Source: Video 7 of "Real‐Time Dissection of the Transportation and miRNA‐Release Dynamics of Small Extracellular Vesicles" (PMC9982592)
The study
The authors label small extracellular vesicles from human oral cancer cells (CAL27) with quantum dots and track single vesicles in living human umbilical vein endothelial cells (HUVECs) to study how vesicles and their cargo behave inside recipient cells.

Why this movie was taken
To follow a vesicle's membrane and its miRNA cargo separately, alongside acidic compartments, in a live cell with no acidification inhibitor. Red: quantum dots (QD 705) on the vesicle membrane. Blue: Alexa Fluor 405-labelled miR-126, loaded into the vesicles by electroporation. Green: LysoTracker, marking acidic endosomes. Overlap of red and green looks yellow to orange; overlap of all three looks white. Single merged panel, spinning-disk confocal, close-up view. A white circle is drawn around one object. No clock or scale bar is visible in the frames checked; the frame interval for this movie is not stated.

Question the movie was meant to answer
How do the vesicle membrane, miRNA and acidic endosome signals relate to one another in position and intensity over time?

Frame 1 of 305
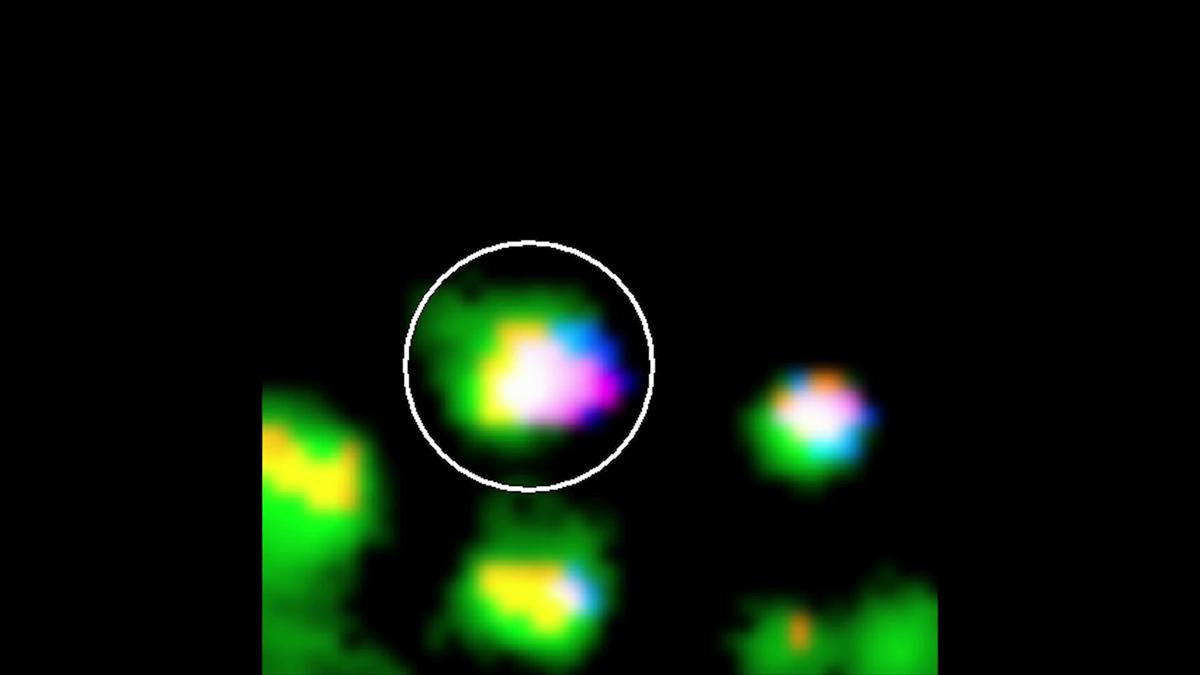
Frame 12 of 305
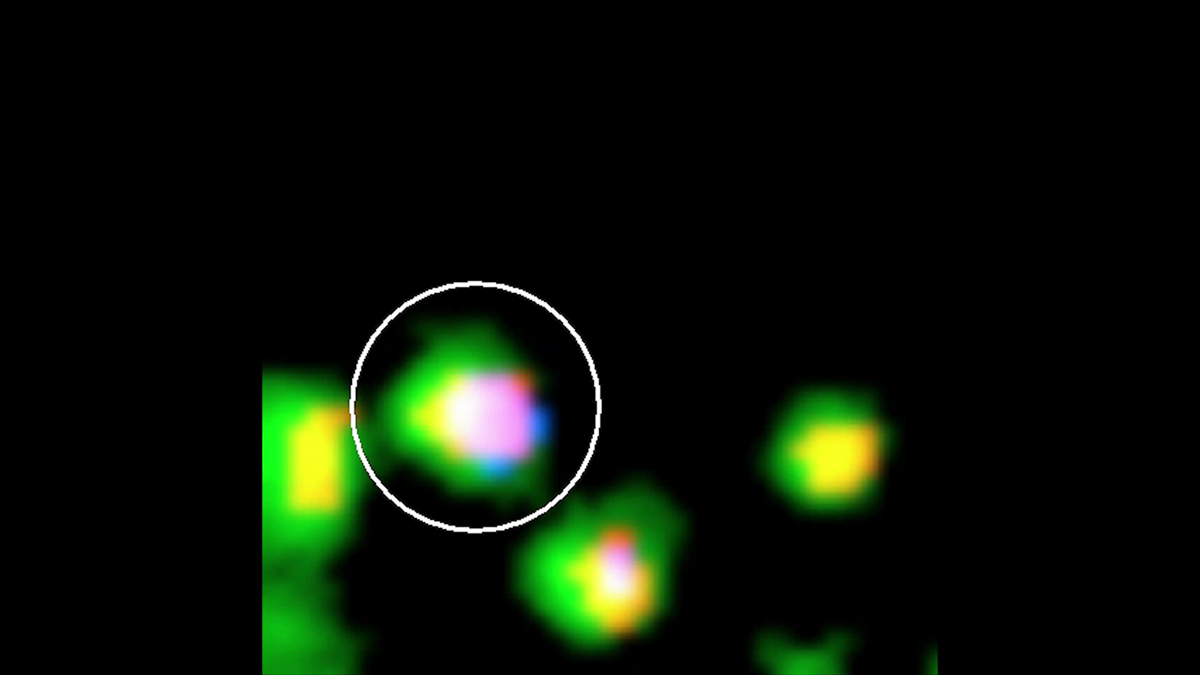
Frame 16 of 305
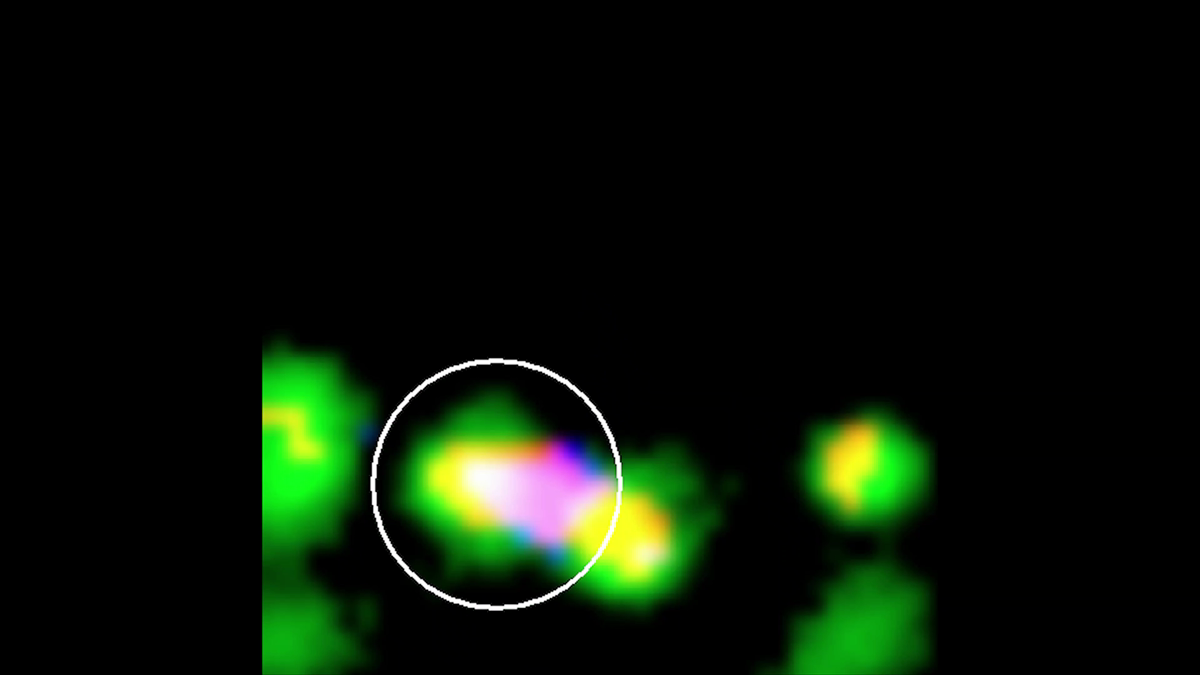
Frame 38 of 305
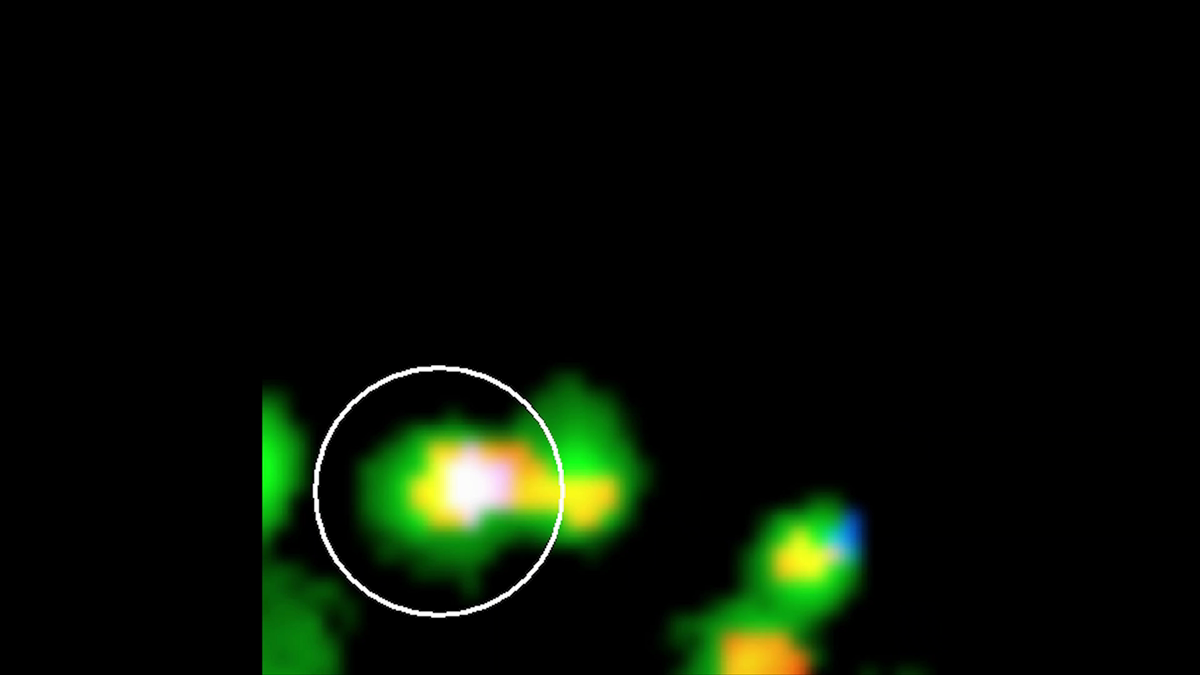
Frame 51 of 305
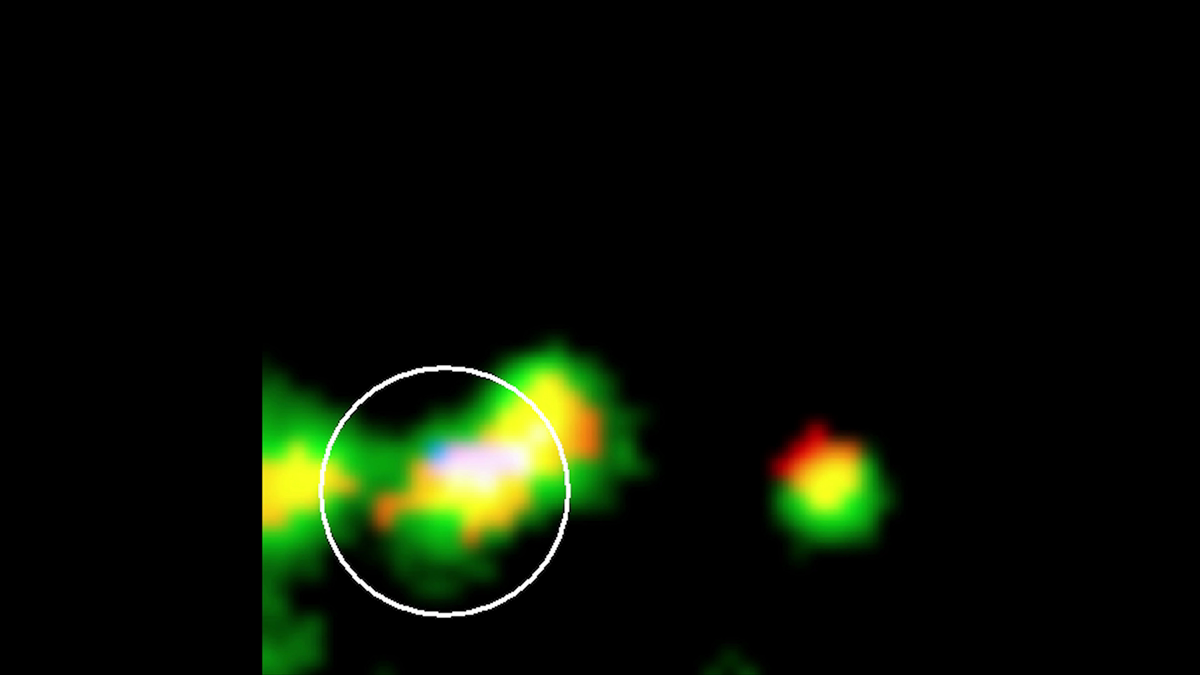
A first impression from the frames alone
MiR-126 signal disappears long before vesicle membrane label, while the endosome stays acidic. Frames: miR-126, quantum dots and LysoTracker start in one core. miR-126 weakens in stages, becomes intermittent from about frame 165, and by the notes is absent in every frame after 265. Quantum dots still expand into a broad core (frames 278, 296) and LysoTracker persists. Known: RNA can be digested in acidic endolysosomes, and quantum dots resist breakdown. Inference: cargo and membrane have different fates in one organelle, by release, digestion or both. Alexa 405 bleaching is a serious rival because miR-126 fades in all endosomes and no cytosolic rise is seen.

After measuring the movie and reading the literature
RNA colour fades before vesicle colour; cause undecided
In one acidic compartment of a living cell the colour marking a vesicle's RNA cargo flickers out before the colour marking its membrane, as the paper itself reports, but the RNA colour also fades in neighbouring compartments and in most tracked spots of a drug-treated control, so the movie alone cannot separate release or digestion from dye bleaching and a hard display cut-off.

The test that would settle the cause, raw intensities at two 405 nm doses with exposure-matched HCQ cells, cannot be run on these movies. What follows separates what is seen from what is inferred.

Seen: one circled endosome starts with vesicle membrane label (quantum dots), miR-126 dye and LysoTracker together. Tracked over 305 frames, the miR-126 colour falls from the start, becomes intermittent after about frame 160 and is last seen at frame 265, while the other colours remain. The final blank is not just a dim field: in frames matched for the other two colours, miR-126 appears in 9 of 18 before frame 265 and 0 of 26 after. But quantum dots also fall to about a fifth and LysoTracker to two fifths, so the first reader's 'expanding' core is wrong.

The paper reports this event: Figure 7a shows it and the Figure 7b kymograph plots it, as release from an acidic endosome. It is not new.

The movies do add caution about cause. Elsewhere in the same field the miRNA colour is nearly gone by about frame 50. In the companion LAMP-1 movie, one neighbour fades smoothly with a nearly constant offset from its quantum dots, while the circled object does separate. In the HCQ movie, which the paper presents as stable colocalisation, 7 of 8 spots that kept their quantum dots lost more than a fifth of their miRNA colour. So part of the fading does not need normal acidification; dye bleaching is the simplest candidate. The paper rules out pH quenching (Fig. 7c), but I found no bleaching control in the passages and supplement pages read.

Against that reading: one of the eight HCQ spots did not fade, none of the eight vanished, and focus changes lower the other colours too. An acid-dependent part is therefore plausible. The paper's fixed cells at 6 h and reporter assays also support acid-dependent cargo loss over hours. Each condition is a single movie.

The late miRNA spot is a real structure, moving with the endosome about 0.3 um from the quantum dots; a channel offset accounts for some of that distance, not all. It reappears in 15 frames after the one that, by eye, matches the paper's 340 s 'gone' panel.

Conclusion: observation confirmed with corrections, already in the source paper, cause undecided; bleaching with a display floor is the likeliest main contributor at about 50%.

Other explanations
1) Release into cytosol after endosomal fusion (authors' reading). For: late blue sits beside red; Fig. 7e and reporter assays support acid-dependent cargo loss and activity over hours; incomplete loss in HCQ. Against: no visible cytosolic rise (diluted dye would be below the floor), no sudden drop, the late spot returns repeatedly and moves with the endosome. About 15% as main cause here.
2) Digestion of RNA in the endolysosome with loss of freed dye. For: acidic compartment, HCQ retention. Against: neither RNA integrity nor free dye is measured. About 15%.
3) Acid quenching: pH 5 and 7 spectra nearly identical over 12 h (Fig. 7c). About 3%.
4) Focus or brightness change alone. For: dim frames, falling red and green. Against: brightness-matched frames, 9 of 18 with blue before 265, 0 of 26 after. About 3% alone, contributory.
5) Channel offset as the whole 'separation'. For: Video 7 neighbours early, blue-red mean +13 px in x with wide spread; Video 8 neighbour +11 to +20 px. Against: late circled offset +37 to +43 px; in Video 8 the circled offset points the other way, -50 to -60 px. Rejected as whole cause.

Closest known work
PMC9982592 (opened): nearest, the source paper; same event, same movie, plotted. Left as new: only technical notes, namely blue fading in 7 of 8 tracked HCQ spots, early fading elsewhere in the field, and blue recurring after the figure's 'gone' panel. No new biology.
PMC11648447 (opened, passages): 2023 review of EV endosomal escape; acidification-triggered back-fusion, and cites a quantum-dot EV plus fluorescent miRNA tracking study, seemingly the source. No bleaching test in passages read.
PMC7156650 (opened, passages): galectin-9 imaging of endosomal escape; dextran lost within about 3 s of damage. Differs: abrupt loss with a damage marker, against gradual flickering loss without one.
PMC12217163, PMC7994380, PMC12949999 (search openings only, not opened): inefficient RNA release from LNP-damaged endosomes; EV content delivery and fusion assays.

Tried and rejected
Fixed hot pixel as late blue: rejected, moves with the circle. Duplicate frames: none. Dimming alone as cause of the final blank: rejected by matched frames; my first draft leaned on it too much. Blue hidden above black after 265: only green bleed; data below the display floor cannot be recovered. Channel offset as sole cause of separation: rejected. Exponential fits (blue 71 frames circled, 8.5 outside): not trusted because of clipping and floor. Backward tracking in Video 9 (9 of 11 down): not used for the count, because tracks run through crowded clusters; bleed in Video 9 also varies (B/G median 0.16, 90th percentile 0.71), so corrected values are approximate. The spot finder in Video 8 kept only the circled object (1 of 1 down); the neighbour result rests on the separate track in a check. Video 8 circled blue alternates between frames (lag-1 autocorrelation -0.79); cause not found.

